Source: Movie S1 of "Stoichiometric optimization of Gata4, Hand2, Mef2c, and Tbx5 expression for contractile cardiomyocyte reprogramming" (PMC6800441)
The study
The authors use retroviruses to force expression of heart transcription factors in mouse embryonic fibroblasts, aiming to turn them into cardiomyocyte-like cells. They compare vectors that give different relative levels of the factors.

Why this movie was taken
It is one of six movies (S1-S6), one per vector condition, used to look at calcium handling. Here the cells received M-G-T, a single three-gene vector encoding Mef2c, Gata4 and Tbx5, without Hand2. The fibroblasts come from αMHC-Cre: Rosa26-GCaMP3 mice, so the calcium sensor GCaMP3 (green, brighter when calcium rises) is made only in cells where the cardiac αMHC promoter has been switched on. Live cells at day 18 after transduction, epifluorescence microscope, single green channel, one panel. Cells were cultured with Tgf-β inhibitors. The movie has 40 frames; frame interval and scale are not stated (counting for the related figure used a 20X objective).

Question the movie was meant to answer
Does calcium signal change over time in these cells without added stimulation, and if so, in which cells and with what pattern?

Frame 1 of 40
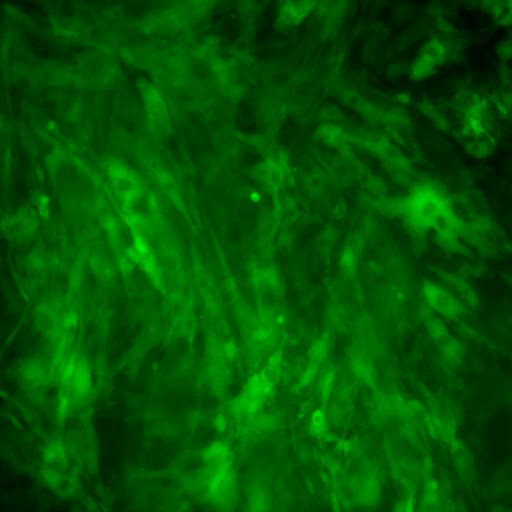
These are mouse embryonic fibroblasts 18 days into forced conversion toward heart muscle by Mef2c, Gata4 and Tbx5, packed into a dense, overlapping layer. Once a cell switches on the αMHC promoter, Cre permanently unlocks GCaMP3 from the Rosa26 locus, so the sensor records that the cell took a cardiac step, not that it is now a working cardiomyocyte. Many cells here carry it: elongated, aligned cells and broader, spread ones, several with dark oval nuclei because GCaMP3 stays largely in the cytoplasm. One bright, spread cell toward the right shows two such nuclei, so it may be binucleate, or two cells may overlap.

In a mature cardiomyocyte, depolarization opens L-type calcium channels, the entering calcium triggers ryanodine receptors to empty the sarcoplasmic reticulum, and SERCA and the sodium-calcium exchanger clear it again. The movie asks whether these cells have assembled enough of that machinery to cycle calcium without stimulation.

For now, brightness differs greatly between cells, but a single frame cannot separate high calcium from more sensor, a thicker cell or out-of-focus neighbours. The small, round, bright bodies are probably rounded or dying cells or debris. Only a rise and fall within the same cell will reveal activity.

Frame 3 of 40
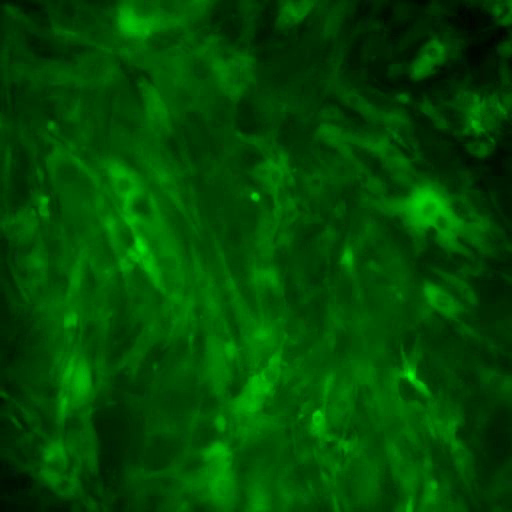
Individual cells are now raising and clearing cytosolic calcium without added stimulation, each on its own schedule. By this frame a small branched cell at the lower right, barely distinguishable before, has lit up through its body and processes. Its lower process had already brightened slightly at frame 2, so calcium may rise there first. A broad cell at the upper left edge lights within one frame step, whereas a star-shaped cell left of centre fired at frame 2 and has already cleared. An elongated cell near the lower centre and one beneath the oval cell at the right had also dimmed a frame earlier, and a broad sheet-like cell between them faded more gradually. These opposite changes argue against a focus or lamp shift, and no shared beat links the cells.

The rises probably reflect release from internal stores, either ryanodine receptor release triggered by calcium entry or IP3-driven release, which fibroblasts can also use; pumps and exchangers would account for the falls. GCaMP3 alone cannot tell these apart, and no clear contraction accompanies them. The bright, apparently binucleate cell stays nearly steady, so its brightness alone does not indicate calcium cycling.

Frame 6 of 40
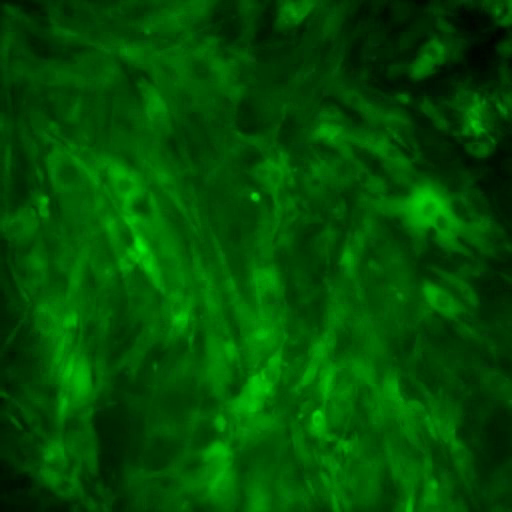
The cells are completing single calcium transients, and in one area the activity may be passing between neighbours. The small branched cell peaked at frame 3, was dimmer a frame later with its signal shifted toward its upper arms, and had returned to baseline by frame 5, so its rise took about one frame and its fall about two. The broad upper-left cell cleared even faster, within one frame.

A broad patch just beside and below the branched cell stays raised from frame 4 to 6. It had already flashed at frame 2, before the branched cell peaked, so spread from the branched cell is not the simplest reading. Nearer the lower centre, a broad arching cell brightens first along the limb nearer the branched cell at frame 4 and through its crown and other limb at 5. The elongated cells beside that second limb then reach their peak at 6. Calcium probably travels along the arch, and the next step would fit gap junctions or released ATP, but independent firing in overlapping cells could look the same. Separate cells farther left also brighten, so the layer still has no common beat.

Clearance is clearly working, probably through SERCA and membrane extrusion. The bright, apparently binucleate cell remains steady.

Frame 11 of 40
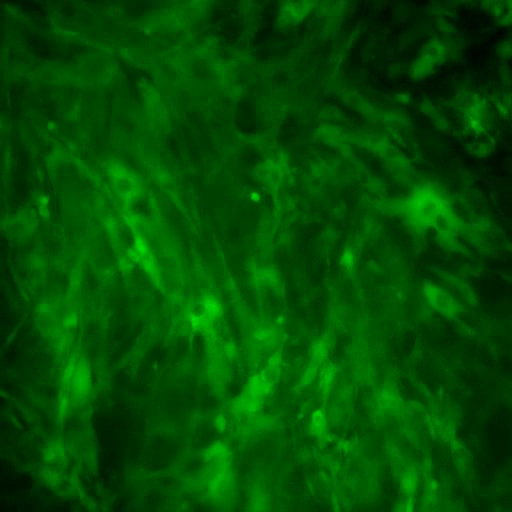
Several cells are now firing repeatedly, each with its own spacing, so their calcium machinery can reset and release again. The small branched cell begins a second transient at frame 9, with its upper arms well ahead of its body, peaks at frame 10, seven frames after its first peak, and is back near baseline by 11. The elongated cells toward the lower centre, high at frames 1 and 6, fall by 7 and rise again at 11, two equal gaps of five frames. The star-shaped cell left of centre, which fired at frame 2 and weakly at 5, rises at 8 and 11 and is low between. The broad upper-left cell brightens at 7 and 10. A compact cell near the lower edge fires at 8, and the cell beneath the oval one flashes at 9.

Such repetition fits store release, SERCA refilling and recovery of the release channels, whether ryanodine or IP3 receptors. Many transients occupy a single frame, so sparse sampling may hide faster cycling.

The patch beside the branched cell is raised at 9, low at 10 while the branched cell peaks, and raised again at 11, so the two do not fire as one. The layer stays uncoordinated, and the apparently binucleate cell stays steady.

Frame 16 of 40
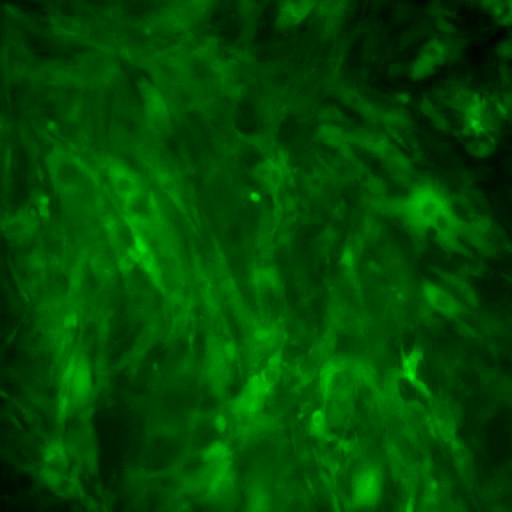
Some cells now look like repeating calcium oscillators, each with its own period. The small branched cell fires a third time at frame 16, six frames after its second peak and close to the earlier seven-frame gap. A compact cell near the lower edge, which fired at 8, flashes at 12 and again at 16, two gaps of four frames. Such regular gaps suggest a cell-intrinsic cycle, probably limited by store refilling and channel recovery, although pacemaker-like membrane activity could also set it. The star-shaped cell left of centre rises only weakly at 13, two frames after its strong transient, and strongly at 15, so its releases vary in size as well as timing.

The broad arching cell near the lower centre is at baseline at frame 14, brightens faintly along the limb nearer the branched cell and at the crown at 15, and through the crown and other limb at 16. It rose in the same order at frames 4 and 5, so its slower rise probably reflects calcium travelling along a long cell, though two overlapping cells could look similar.

The patch beside and beneath the branched cell rises at 11, 13 and more weakly at 15, about every second frame, which is close to the sampling limit. The branched cell stays quiet until 16, so tight coupling between them looks unlikely. The apparently binucleate cell remains steady.

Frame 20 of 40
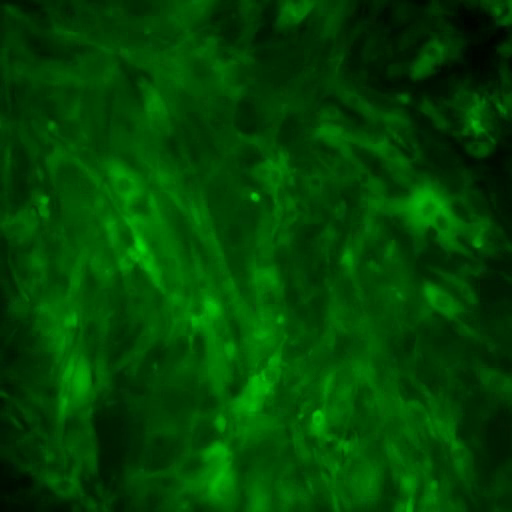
Calcium cycling continues cell by cell, and a sequence seen earlier repeats toward the lower centre. The broad arching cell, which peaked at 16, is back near baseline in its crown by 17, so its clearance is not slow. The elongated cell beside it reaches its peak at 17 as the arch fades, the same order as at frames 5 and 6. A repeat makes local signalling somewhat more likely, but two cells with similar periods could keep the same order by chance.

The star-shaped cell left of centre fires strongly at 18, is low at 19 and rises again, more weakly, at 20. Its gaps of two to three frames make it a faster oscillator than the branched cell. The compact cell near the lower edge likewise gives a smaller flash at 18, only two frames after its last. Both weaker rises follow a strong one closely, as incompletely refilled stores would predict, although a peak missed between frames could also explain them. The branched cell clears by 18 and then stays quiet, consistent with its six-to-seven-frame cycle. The apparently binucleate cell stays steady.

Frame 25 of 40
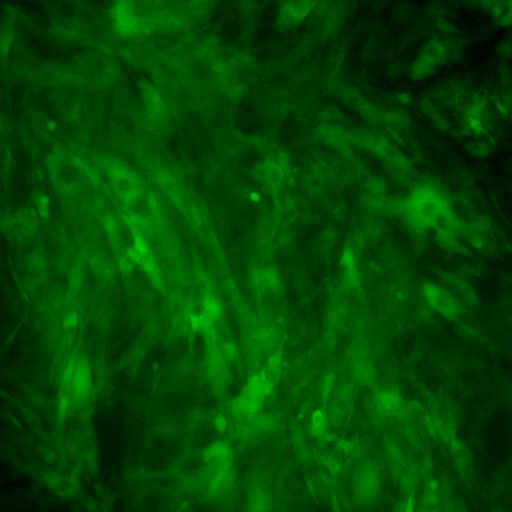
The small branched cell now behaves as a steady oscillator: its fourth transient peaks at frame 23, giving successive gaps of seven, six and seven frames. At frame 22 only a thin upper process is lit; a frame later the body is bright, and by frame 24 it has cleared. The upper arms also led at frame 9, and the lower process brightened first at 2, so release may start in the processes and spread inward by calcium-induced release, though sampling is coarse. Such regularity favours an intrinsic refilling or membrane clock over random triggering.

A spindle cell toward the lower centre, one of the elongated cells seen earlier, is also bright at 23, six frames after its last peak. With peaks at 1, 6, 11, 17 and 23 it is as regular as the branched cell but runs faster, so their meeting here is probably chance. The patch beside the branched cell is bright too, yet it also flashes at 21 and 25 without it.

The star-shaped cell left of centre rises only weakly at 23 and fires fully at 25, while a spot beside it flashes alone at 22. The compact cell near the lower edge flashes at 21, and the broad cell at the upper left edge lights at 25. The apparently binucleate cell remains steady.

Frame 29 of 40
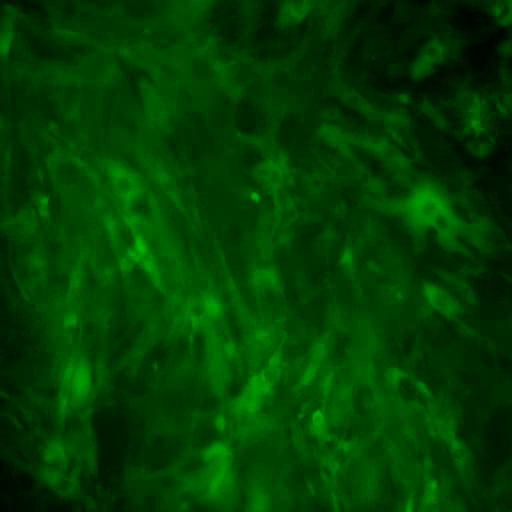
The layer keeps cycling calcium cell by cell, and release lasts for different times in different cells. The star-shaped cell left of centre has cleared its frame 25 transient by frame 26, rests through 28 and fires more weakly at 29, a gap of four frames. The compact cell near the lower edge instead brightens at 26, is brighter at 27, is still slightly raised at 28 and has cleared by 29. It comes six frames after its flash at 21, and its earlier gaps ran from two to four frames, so it is less regular than the branched cell. This broader transient may reflect longer release or slower clearance.

Toward the lower centre, the limb of the arching cell nearest the spindle cell brightens at 28 and dims as the spindle lights fully at 29. That order was also seen at 5 to 6 and 16 to 17, and the spindle keeps its six-frame spacing. Gap junctions, released ATP or one wave crossing overlapping processes could pass such a signal; two similar clocks drifting in step are still possible.

At 29 the lower process of the branched cell lights, after a faint rise at 28, while its body is still nearly dark. This comes seven frames after the process signal at 22 and may start a fifth transient. The apparently binucleate cell stays steady.

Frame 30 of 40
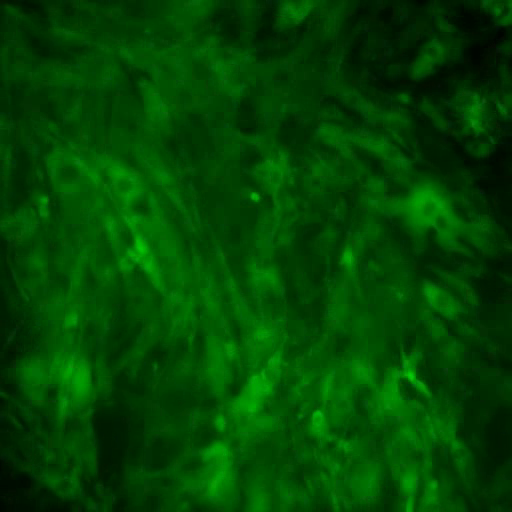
The small branched cell fires its fifth transient, on schedule: its body and processes are bright at frame 30, seven frames after the last peak, so its gaps run seven, six, seven and seven. Its lower process was already lit at frame 29, in the place it occupies now, so that early signal probably was its own. This supports release starting in a process and then recruiting the body, probably by calcium-induced release. At frames 9 and 22 the upper processes led most strongly, however, so the initiation site may not be fixed.

The broad patch just beside it brightens too, having shown only a small bright area at 29. Since that patch flashes every two to four frames, some meetings with the branched cell are expected by chance.

Elsewhere, a broad cell toward the lower left more than doubles its signal within this one frame, and the cell beneath the oval one rises moderately, while the star-shaped cell and the spindle cell toward the lower centre clear. A different upper-left cell from the one at the edge rises slightly around its dark nucleus. Rises and falls still coincide across the layer, without a common beat. The apparently binucleate cell stays steady.

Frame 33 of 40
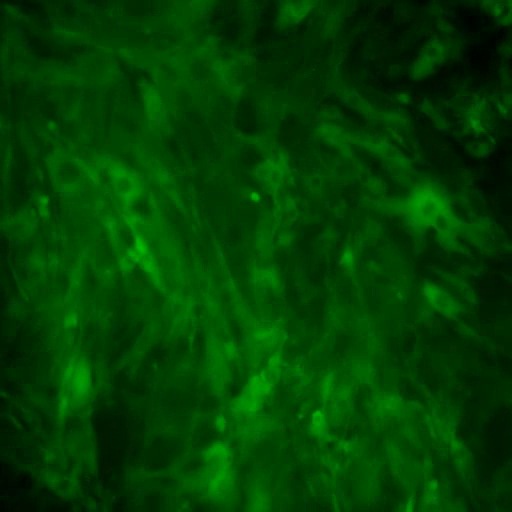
The small branched cell completes its fifth transient by clearing calcium more slowly in its upper arms. At frame 31 its body has dimmed while the upper arms stay lit, and by 32 it has cleared. Its first transient also ended in the upper arms, so release probably lasts longer, or extrusion and SERCA uptake are slower, in that part of the cell. A second cell lying over it could look similar.

The broad neighbour that rose with it at frame 30 drops within one frame. A patch in about the same place brightens weakly at 33 while the branched cell is silent, so if this is the same cell, the two do not need to fire together.

The compact cell near the lower edge starts to brighten by 31, flashes strongly at 32 and clears by 33. That peak comes five frames after its last, within its two-to-six-frame range. The broad lower-left cell clears by 31, as does the upper-left cell with the dark nucleus, which rises weakly again at 33. The layer as a whole is unusually quiet at 33. The apparently binucleate cell stays steady.

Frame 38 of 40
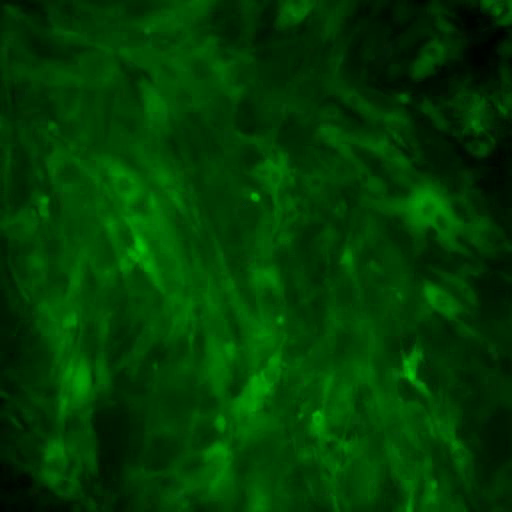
The small branched cell starts its sixth transient after staying silent from frames 33 to 36. At frame 37 its upper arms and lower process light while the body between them is still dim, and by 38 the body is bright. That is eight frames after its last peak, slightly longer than its earlier gaps of six or seven. With both ends leading, a single moving start site looks less likely than I suggested. Calcium entering through the membrane would raise concentration fastest in thin processes, which have much surface for their volume, and could then trigger store release in the body; a fast wave between frames remains possible.

The broad patch beside it flashes again at 36 and is dim at 38, further evidence against obligatory coupling. Toward the lower centre, the arching cell's near limb and the upper end of the spindle cell rise at 34, the spindle's lower end follows at 35, and all have cleared by 36. This repeats the order at 28 to 29, and the spindle again keeps its six-frame gap, so chance alone looks less likely, although overlapping cells could still mislead. The compact cell near the lower edge gives a smaller flash at 37, five frames after its last, and the star-shaped cell rises weakly at 36. The apparently binucleate cell stays steady.

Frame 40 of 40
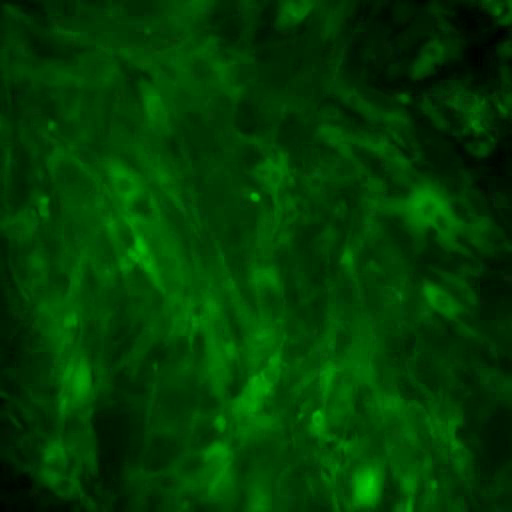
The layer ends as it began, with the active cells cycling calcium on their own schedules. The small branched cell finishes its sixth transient within one frame: by frame 39 its body and lower process are dark and only a faint trace remains in an upper arm. The slower upper-arm clearance seen before is thus not constant.

As it clears, several broad cells at the upper left edge light strongly together, though their earlier flashes mostly came separately, and a rounded patch beside the oval cell flashes; all fade by frame 40. The compact cell near the lower edge then fires intensely, three frames after its smaller flash at 37, so its gaps vary from two to six frames. The smaller flash may have left more calcium in the store. The star-shaped cell rises weakly, and the arching cell brightens six frames after its last rise, though the movie ends before its spindle neighbour could follow.

Over the movie, a subset of αMHC-lineage cells shows spontaneous, repeated release and clearance, some fairly regular, without layer-wide synchrony. The steady, apparently binucleate cell shows that the sensor marks lineage, not activity. Without visible contraction or channel tests, these oscillations cannot be called cardiomyocyte-like excitation, since fibroblast IP3 signalling remains possible.

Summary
These fibroblasts carry Mef2c, Gata4 and Tbx5, and those that switched on αMHC make GCaMP3, which brightens as cytosolic calcium rises. A subset of them raises and clears calcium spontaneously, each on its own schedule. A small branched cell peaks at frames 3, 10, 16, 23, 30 and 38, each time returning near baseline within one to two frames. A spindle cell toward the lower centre is as regular but faster, at 1, 6, 11, 17, 23, 29 and 35. A star-shaped cell fires less regularly, at 2, 8, 11, 15, 18, 20, 25 and 29, with weak rises at 5, 13, 23, 36 and 40. A compact cell near the lower edge flashes at 8, 12, 16, 21, 27, 32 and 40, with smaller flashes at 18 and 37. A broad arching cell rises limb by limb at 4 to 5 and 15 to 16, as if calcium travelled along it. The cycles probably combine store release or calcium entry with SERCA uptake and extrusion, but the reporter cannot identify the channels. Many cells, including the bright, apparently binucleate one, show no clear transients; that cell only dims slowly, by about 30%, as bleaching would produce. No clear contraction or layer-wide beat appears.

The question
Yes: calcium changes without added stimulation, in a scattered subset of αMHC-lineage cells, as repeated and mostly brief transients without layer-wide synchrony. The movie answers this clearly. About a tenth of the imaged area rises by more than a third at some point, but never more than about 3% at once. Frames 11 and 25 show the star-shaped cell high, and frame 30 shows it low; the branched cell is bright at 30 and dark at 11, 25 and 40; the compact cell lights at 40. Opposite changes in different cells rule out a focus or lamp effect as the main cause. The pattern is answered only partly, because the frame interval is not stated, single-frame peaks may hide faster cycling (the patch beside the branched cell often flashes every second frame), and overlapping cells prevent a reliable count. Whether the transients are cardiomyocyte-like remains unanswered. In earlier work with an αMHC reporter, too, only a fraction of reporter-positive cells showed spontaneous calcium activity [PMC3935923].

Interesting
The branched cell keeps gaps of seven, six, seven, seven and eight frames, and the spindle cell gaps of five, five, then six, suggesting intrinsic refilling or membrane clocks. I am fairly sure of both rhythms, but not of their mechanism. Faster imaging while blocking ryanodine receptors, IP3 receptors, SERCA or L-type channels in turn would separate the possibilities.

In five of its six transients, the branched cell's processes light before its body, at frames 2, 9, 22, 29 and 37. Calcium entry in thin processes may trigger release in the body, although overlapping cells or a fast wave could look similar. My confidence is moderate; confocal line scans and local calcium uncaging could test it.

Toward the lower centre, the arching cell's near limb peaks one frame before the spindle's lower end at 5–6, 16–17, 28–29 and 34–35. It starts slightly ahead at 22–23 and rises in the same frame at 11, and the spindle never leads. This is the best hint of local coupling, but two clocks with similar periods could stay in step by chance over so few cycles. By contrast, the patch beside the branched cell coincides with it no more than chance would predict. A longer, faster recording would test the fixed order, and gap-junction blockers or apyrase, which degrades ATP, would test the route.

